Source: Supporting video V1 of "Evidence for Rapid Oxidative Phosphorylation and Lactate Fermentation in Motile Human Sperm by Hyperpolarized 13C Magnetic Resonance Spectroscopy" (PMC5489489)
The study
The authors take semen from healthy volunteers, wash the sperm, measure their concentration and motility, and use hyperpolarized 13C magnetic resonance spectroscopy to follow what live sperm do with labelled pyruvate.

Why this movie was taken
It illustrates the current method of motility assessment, computer-aided sperm analysis (CASA; SCA 6.1 software). For this assay live human sperm are loaded in a 10 µm deep Leja chamber slide and viewed by microscope; no fluorescent marker is described. Two panels appear to show the same field: right, the plain recording; left, the same recording with coloured software marks and tracks (red, blue, pale yellow) on the sperm. The paper gives no colour key; such colours usually mark motility classes, but this is unsure. Also not stated: whether this is raw semen or washed sperm, the donor, frame interval, and scale. No clock or scale bar is visible.

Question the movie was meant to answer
Which sperm in the field move, along what paths, and which do not?

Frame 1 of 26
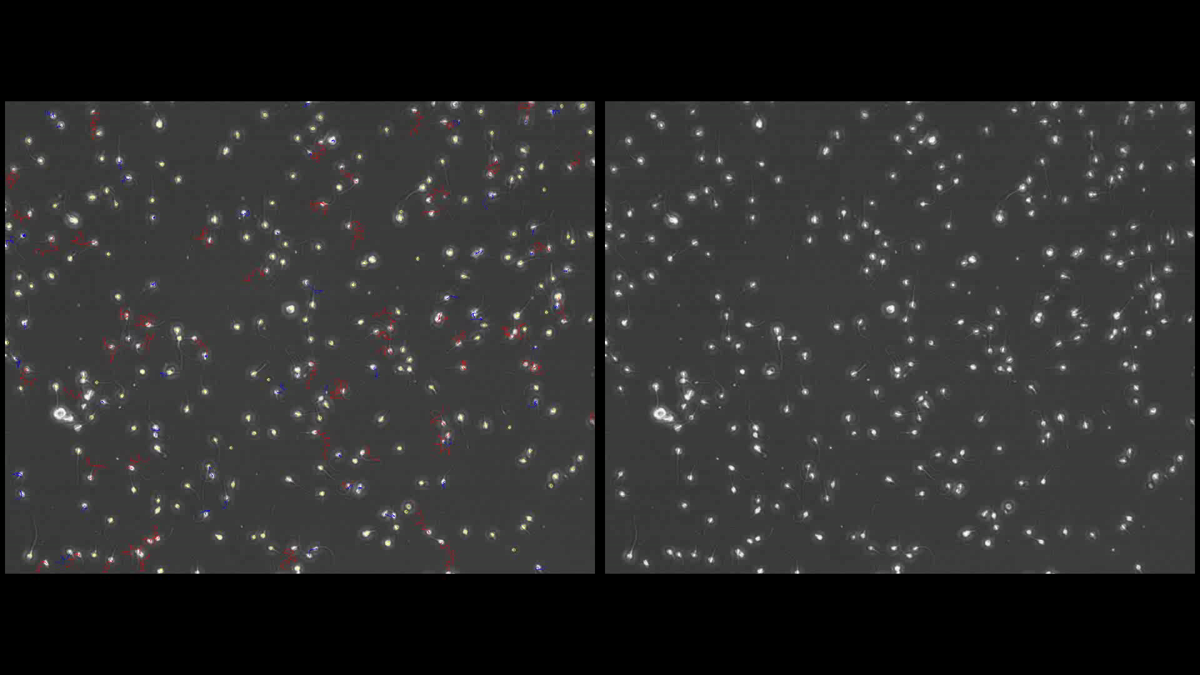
These are human sperm, each a compact head packed with condensed DNA, a mitochondria-rich midpiece and a long flagellum. In a swimming sperm, dynein motors hydrolyse ATP to slide the axoneme's microtubules, and the resulting bending waves push the cell forward. That ATP comes from mitochondrial respiration in the midpiece and glycolysis along the principal piece, so motility partly reads out the energy metabolism that the study follows with labelled pyruvate. The 10 µm chamber keeps the cells swimming nearly in one plane, where the software can follow their heads.

A few hundred sperm lie mostly singly and point in all directions, with no shared heading. Their dense heads shine with halos, probably from phase contrast, while the thin flagella show on only some cells; a missing tail may simply be too faint or out of focus. Near one side, several sperm gather around a larger ring-like body, possibly a round cell or debris.

One still cannot show who swims. However, the software has already drawn jagged paths beside a minority of heads and only compact marks on most, suggesting a mixed population: some progressing, some moving in place, many immotile. The jaggedness would fit heads swinging side to side as the flagellum beats.

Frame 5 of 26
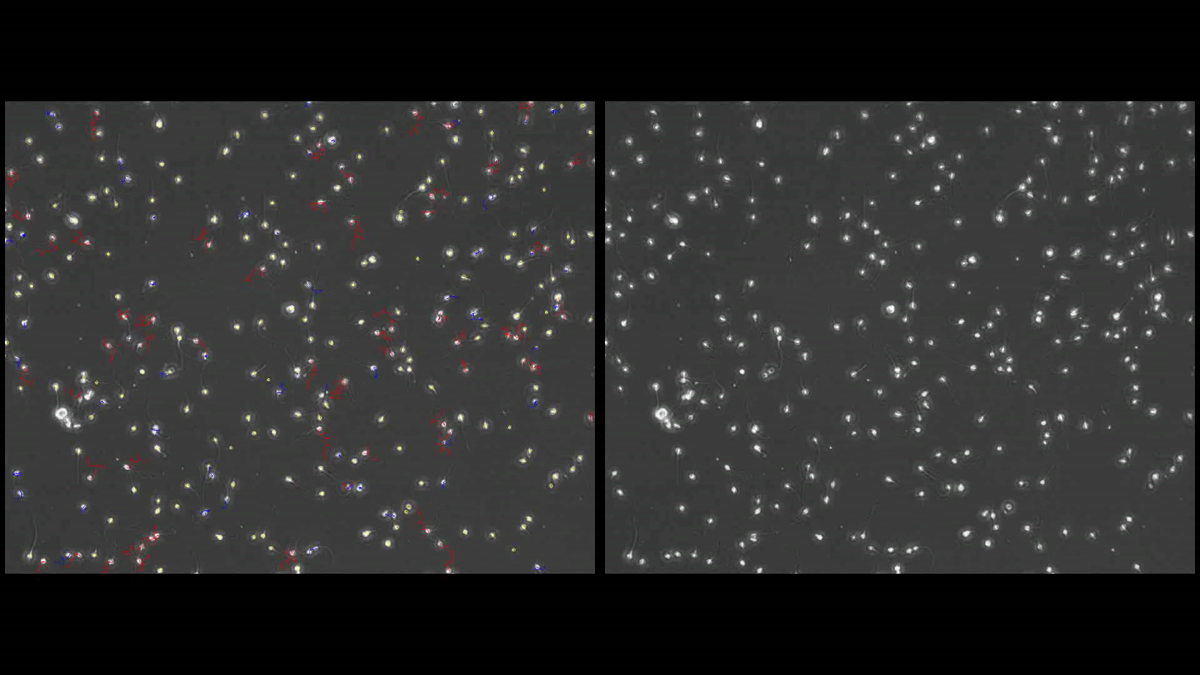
A minority of sperm are now visibly propelling themselves while most hold their positions, which supports the mixed population suggested earlier. In the plain recording, two touching sperm part as both move off in nearly opposite directions, so each is driven by its own flagellum. Dozens of others shift, typically by about a head length and the fastest by about two. They travel in different directions past neighbours that stay fixed, so active swimming explains this better than fluid flow or stage drift.

Beside the ring-like body, one swimmer moves toward an elongated bright cell, probably a sperm, that touches the ring. That cell meanwhile swings to a new angle while its inner end stays against the ring, as if attached there and turned by its own beat or by its neighbour's.

Some flagella appear, fade or change position between frames while their heads barely shift. This fits tails beating through the focal plane. The still sperm could be dead, short of ATP, structurally defective or stuck to the glass; stillness alone cannot tell these apart.

The software's paths have not visibly lengthened as the sperm move, so they probably summarise the whole analysed recording rather than growing with each frame.

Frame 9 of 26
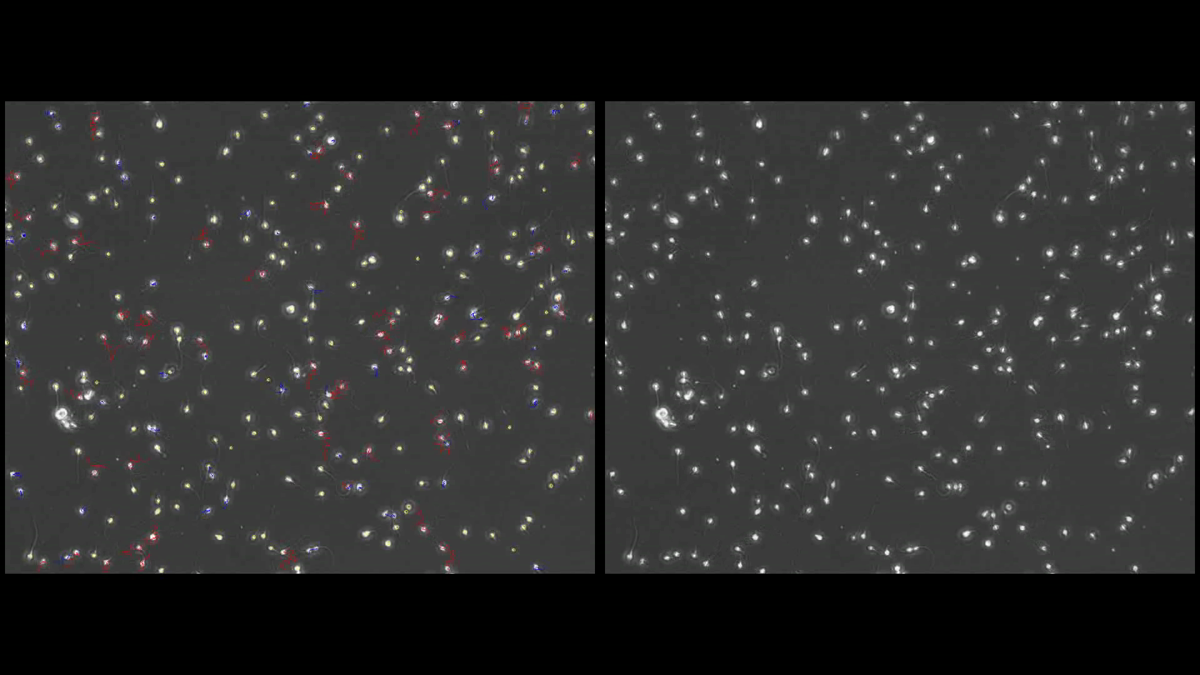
The motile minority keeps swimming on separate courses, while most sperm still hold station among them. One swimmer moves steadily past fixed neighbours, and another closes on a second sperm that is itself advancing. Most movers shift by about a head length over the interval and the fastest by about two. Another sperm draws up almost against a stationary neighbour. With no shared direction, these approaches are probably chance encounters in the shallow chamber, not attraction. At the ring-like body, the swimmer that was approaching now touches the cell attached to the ring and stays beside it.

One sperm is not progressing at all: its head loops around a smaller, dimmer head nearby, first touching it and then swinging wide, with its flagellum pointing back toward that companion. This fits tight circling from an asymmetric beat, or a tail held at one spot. In mouse sperm, cells that do not roll swim in circles, and tethered cells spin about their attachment (PMC4354980).

A further sperm's head swings to one side and then back as it advances. This is direct support for the earlier idea that the jagged paths come from head yaw: each flagellar bend pushes the head sideways, and the opposite bend pushes it back.

The swimmers' brief halt midway is probably a repeated image, since every cell freezes at once; it should not be read as dynein stopping.

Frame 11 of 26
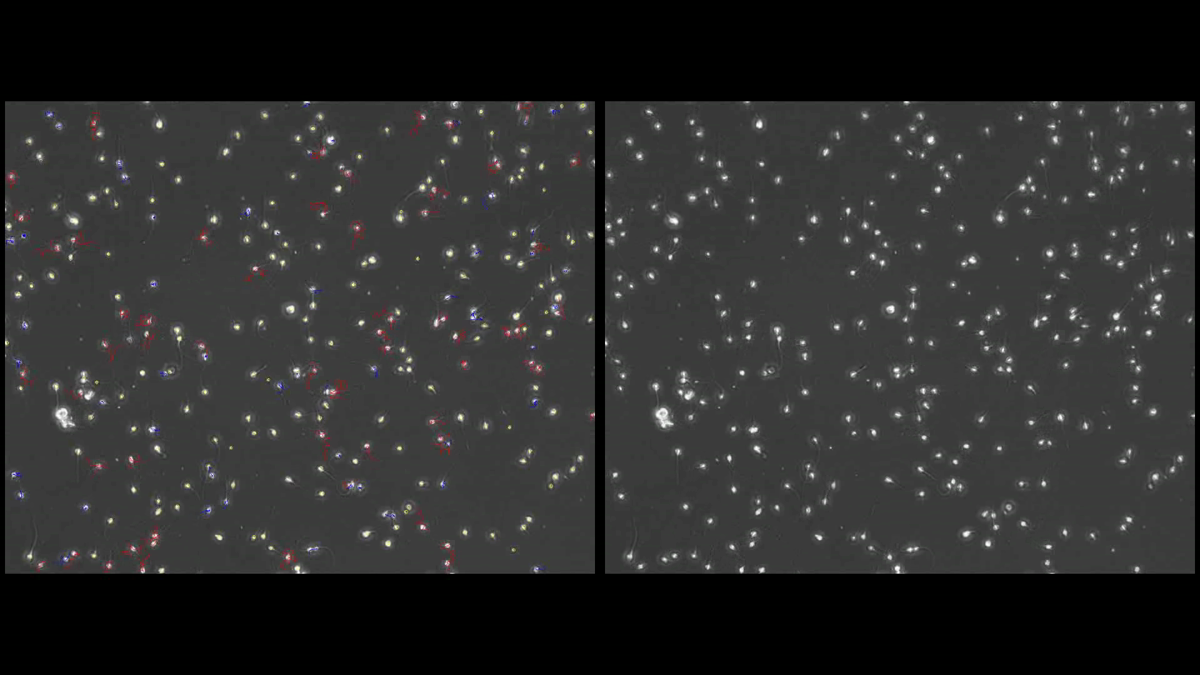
The swimmers keep turning ATP into bending waves, and many heads oscillate with modest net progress. One sperm swings to one side and returns almost to its starting point, and another zigzags while creeping forward. Both have jagged paths, further supporting flagellar bending as the source of head yaw: a head can trace a long path while the cell gains little ground.

The circling sperm swings back in toward its dim companion, and the gap between the two heads nearly halves. Elsewhere one swimmer advances on another and cuts their gap by about a third, doing most of the closing itself. In another meeting two heads come to touch side by side and then part, and a close pair overlaps until it looks like one. These meetings fit chance crossings in a shallow chamber. One advancing sperm shows its flagellum behind its head, as expected for a cell pushed from the rear.

A sperm with a compact mark barely shifts, probably because its beat gives little thrust or it is tethered. Most sperm stay fixed, so the immotile majority persists. The first step carries many swimmers noticeably farther than the second, but uneven frame timing could explain this without energy loss.

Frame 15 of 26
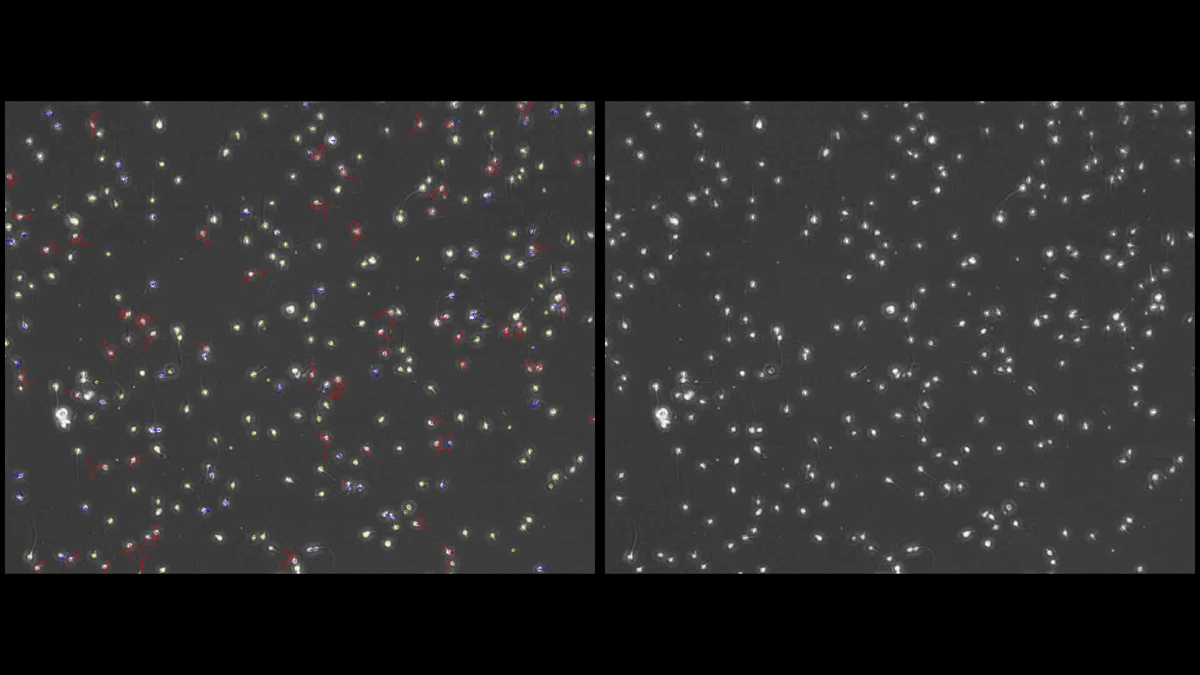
The motile sperm keep swimming, and they differ in how far each gains ground. One leaves a cluster of fixed neighbours and opens a gap. In a closely paired couple, one partner pulls away, so their contact was not firm adhesion. Another closes on a stationary sperm, again fitting chance encounters.

One sperm advances in nearly the same direction throughout the interval, while another's head swings sideways and returns with little gain. Both may be spending ATP on dynein-driven bending, but only a few steps are sampled here, and cells that look straight in this stretch trace zigzags earlier. Momentary straightness is therefore weak evidence for a more symmetric or more efficient beat; the head may simply have been caught at similar points of its yaw. A few sperm with short software marks creep along them, so a short path can mean slow swimming as well as beating in place.

Displacements pick up again late in the interval, supporting uneven frame timing over energy loss for the earlier slowdown; another simultaneous standstill midway is probably a repeated image. Most sperm remain fixed.

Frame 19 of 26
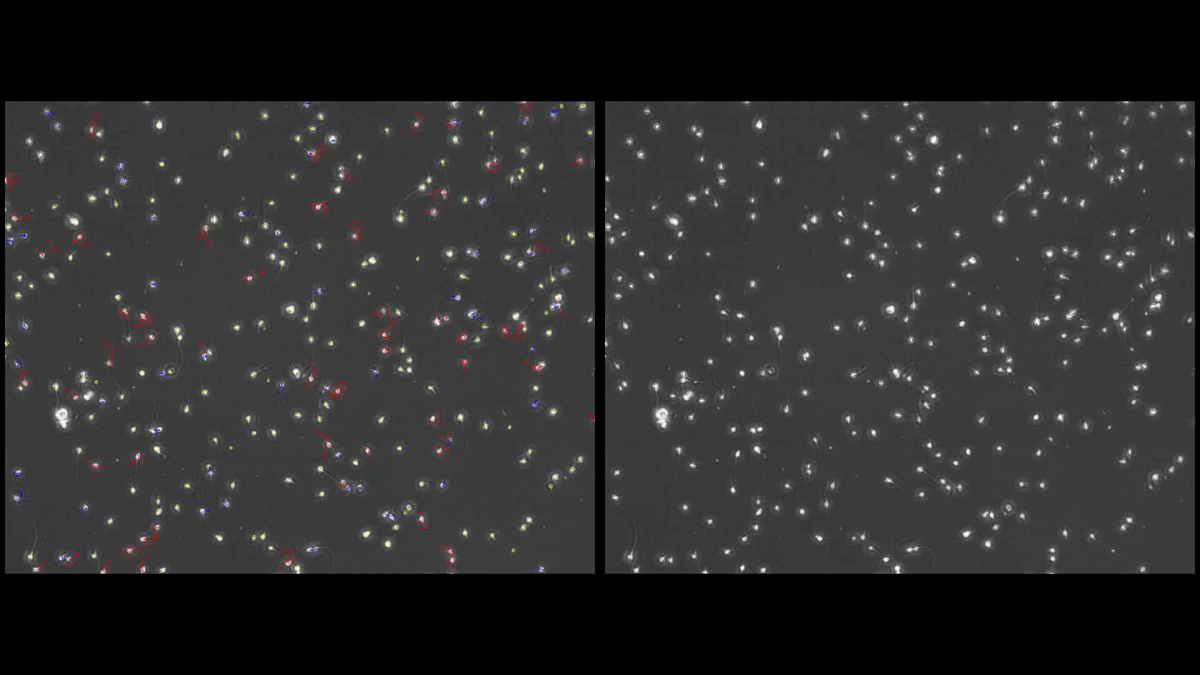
Active sperm keep driving themselves along independent courses, and encounters now make up much of the visible change. Two swimmers approach each other head-on, shrinking the gap between their heads to about half, with neither clearly turning aside. Elsewhere, a swimmer draws up to a fixed sperm until the heads nearly merge, then separates again as it slides past, so this was a brief meeting rather than lasting attachment. Human sperm heads are flattened and only a few micrometres long, so a 10 µm chamber probably leaves room for cells to slip over one another.

One sperm advances fairly straight toward a stationary neighbour. Another moves past a neighbour, then shifts sideways, which could be head yaw or a real turn. A swimmer's flagellum shows behind its advancing head, again consistent with thrust from the rear. The circling sperm keeps rounding its dim companion, now on a wide arc.

The fixed majority stays put, even beside active cells, so passing swimmers do not visibly carry them along; attachment to the glass would explain this well. The midway standstill is again probably a repeated image. Nothing here suggests the motile fraction is losing power.

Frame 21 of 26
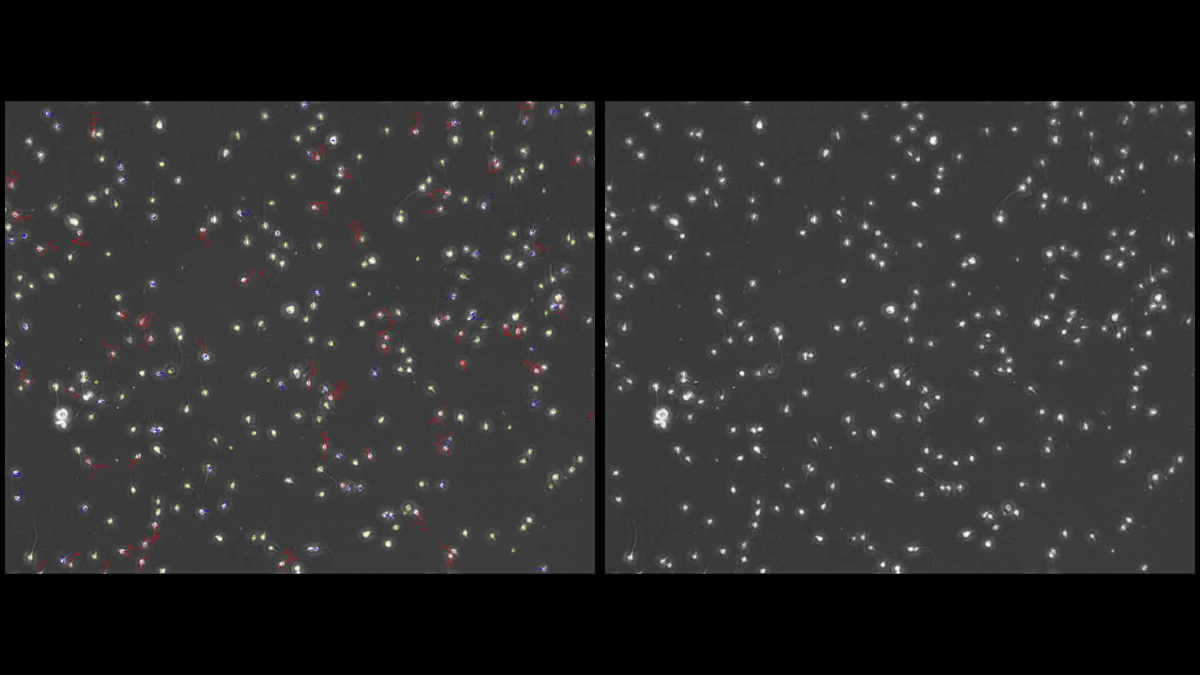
The motile sperm keep rearranging themselves among fixed cells, breaking contacts and making new ones. The two swimmers that were approaching head-on come within about two head lengths, slip past side by side and begin to part, so even a close encounter neither joins nor stops them. Another sperm that began almost touching a neighbour slides away until a clear gap opens, while its partner stays exactly in place. Thrust came from one flagellum only, and any contact was too weak to hold the swimmer or drag the partner. At a cell's scale viscosity overwhelms inertia, so a sperm without its own beat does not coast after being passed.

Other swimmers cut their gaps to slow or stationary heads by about half. Another first steps sideways, then continues on a changed heading, probably part of the head-yaw zigzag. A merged pair resolves into two heads with little travel, fitting a small slide or turn.

Movement continues through both steps without a shared standstill, supporting the repeated-image explanation for earlier halts. The immotile majority is unchanged.

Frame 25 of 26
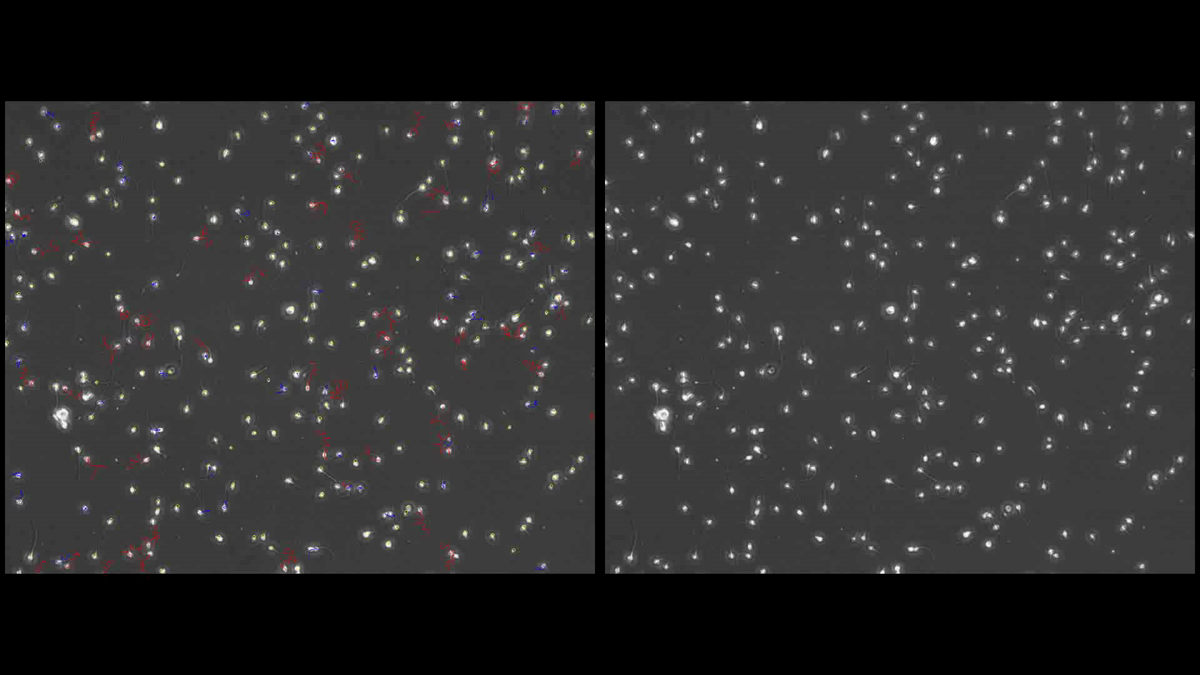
The motile sperm carry on swimming and separate further from one another, while the fixed majority still holds its ground. Two neighbouring swimmers widen the gap between their heads step by step as each follows its own heading, so their beats are not locking them together as a pair. Another sperm shifts sideways, then turns its displacement along a new direction, which could be head yaw or a real turn.

One sperm marked with a compact track stays almost in place while its flagellum appears and then points another way. This suggests a live axoneme still bending, but delivering little net thrust, perhaps because the head is tethered or the beat is weak.

Several swimmers now lie at or just beyond the ends of their drawn paths. This corrects the earlier idea that the paths cover the whole recording: they probably cover a fixed stretch that ends before the movie does. Their continued progress gives no sign of exhaustion; the shared mid-interval standstill again looks like a repeated image.

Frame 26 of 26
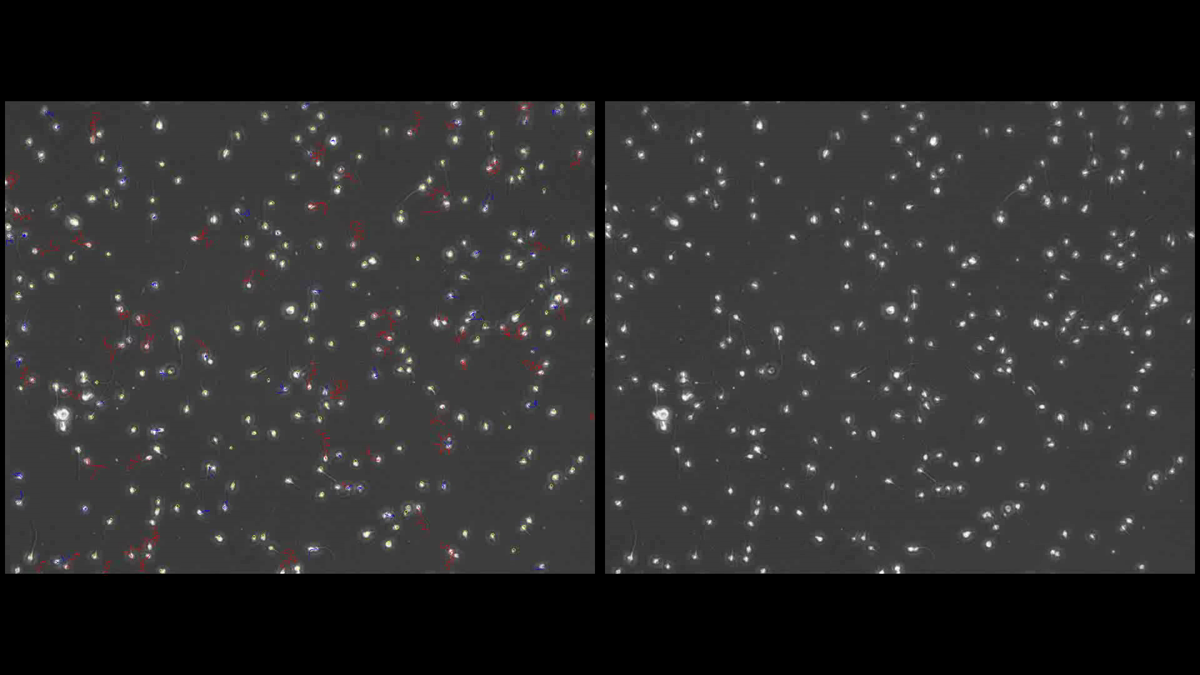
The motile minority is still swimming as the movie ends, with flagella beating independently among an unchanged, mostly fixed population. One sperm advances about a head length with its flagellum stretched out behind it, as expected for a cell pushed by tail bending. Near the large ring-like body, another draws closer to a sperm that does not move, again probably a chance approach. Two heads that overlapped are now distinguishable because at least one has shifted.

One swimmer moves clearly farther beyond the end of its drawn path, strengthening the view that the paths cover only a limited stretch of the recording.

Across the movie, motility varies from cell to cell. Roughly a quarter of the bodies that can be followed range over more than a head length or two, others swing or creep with little gain, and about 60% stay put. One circles a companion instead of progressing. The swimmers' steps are as long late as early within the scatter, but so short a recording is a weak test of fatigue. Differences between cells could reflect ATP supply, axoneme structure, viability or sticking to glass. Tracking shows how well each sperm moves, not which fuel powers it or why others are still, which is where metabolic measurements could add information.

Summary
Human sperm swim when axonemal dyneins use ATP to slide microtubules, sending bending waves down the flagellum that push the head forward. ATP comes from midpiece respiration and from glycolysis along the tail. No clock is visible, so times are frame numbers.

Frame 1 shows a few hundred sperm without a shared heading. By frame 5 a minority were moving past fixed neighbours in all directions, which argues against drift, and one swimmer was approaching a cell attached to a ring-like body; it touched that cell by frame 9. From frame 5 onward one sperm looped around a dim companion instead of progressing. Through frames 9 to 11, heads swung sideways and back while gaining little ground, as expected from alternating flagellar bends. By frame 15 swimmers, swinging cells and slow creepers could be told apart, although straightness over a few frames did not mark a stable type. In frames 19 to 21, two head-on swimmers slipped past each other and still partners were not dragged along. By frames 25 to 26, several swimmers had passed the ends of their drawn paths. The motile cells did not visibly tire, though the recording is too short to test this well. Shared brief standstills were probably repeated images.

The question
The movie answers partly. Roughly a quarter of the bodies that can be followed travel clearly, independently and in many directions; about 60% hold their positions from frame 1 to frame 26, and the rest creep or swing. Nearly all travelling heads zigzag: net progress is typically about a third of the distance the head traces, and stretches that look straight last only a few frames. The zigzag fits head yaw, but its exact shape also depends on how often the head is sampled. Some cells with compact marks barely shift, and in frame 25 one moves its flagellum almost in place.

The software's paths appear complete in frame 1, so movement in the plain recording is the stronger evidence. Without scale, frame interval or colour key, speeds and motility classes cannot be assigned. Stillness does not distinguish dead, ATP-poor, defective or stuck sperm.

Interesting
1. At least one nearly stationary sperm still moves its flagellum (frame 25). Its axoneme may work while the head is tethered or thrust is weak, so low displacement need not mean ATP failure; in other work, human sperm held by the head still beat at about 20 Hz (PMC5680276). Moderately sure; test with high-speed flagellar imaging, non-stick slides and a viability dye.

2. One sperm's head swings more than half a turn around a small dim head across the movie, at a distance that widens and narrows. It may be circling because its beat is asymmetric and it does not roll, or its tail may be held there; in mouse sperm both circling and spinning about a tether are known (PMC4354980). Confident about the motion, unsure of the cause; test with fast imaging of the tail and head orientation.

3. At the large ring-like body, an attached elongated cell swings around (from frame 3) and a swimmer joins it and passes along the ring to its other side by frame 26. If the body is a leukocyte or immature germ cell, sperm may adhere to it, and a leukocyte could expose them to reactive oxygen species. It could equally be debris that sperm bump into. Low confidence, from one cluster; test with CD45 or peroxidase staining and motility measured against distance from such bodies.

4. One fixed sperm has a long tail curving toward a small ring-like halo. A coiled tail tip is possible, but a separate head moves away from the ring between frames 1 and 21, so another cell does lie there. Low confidence; test with higher magnification and tail staining.

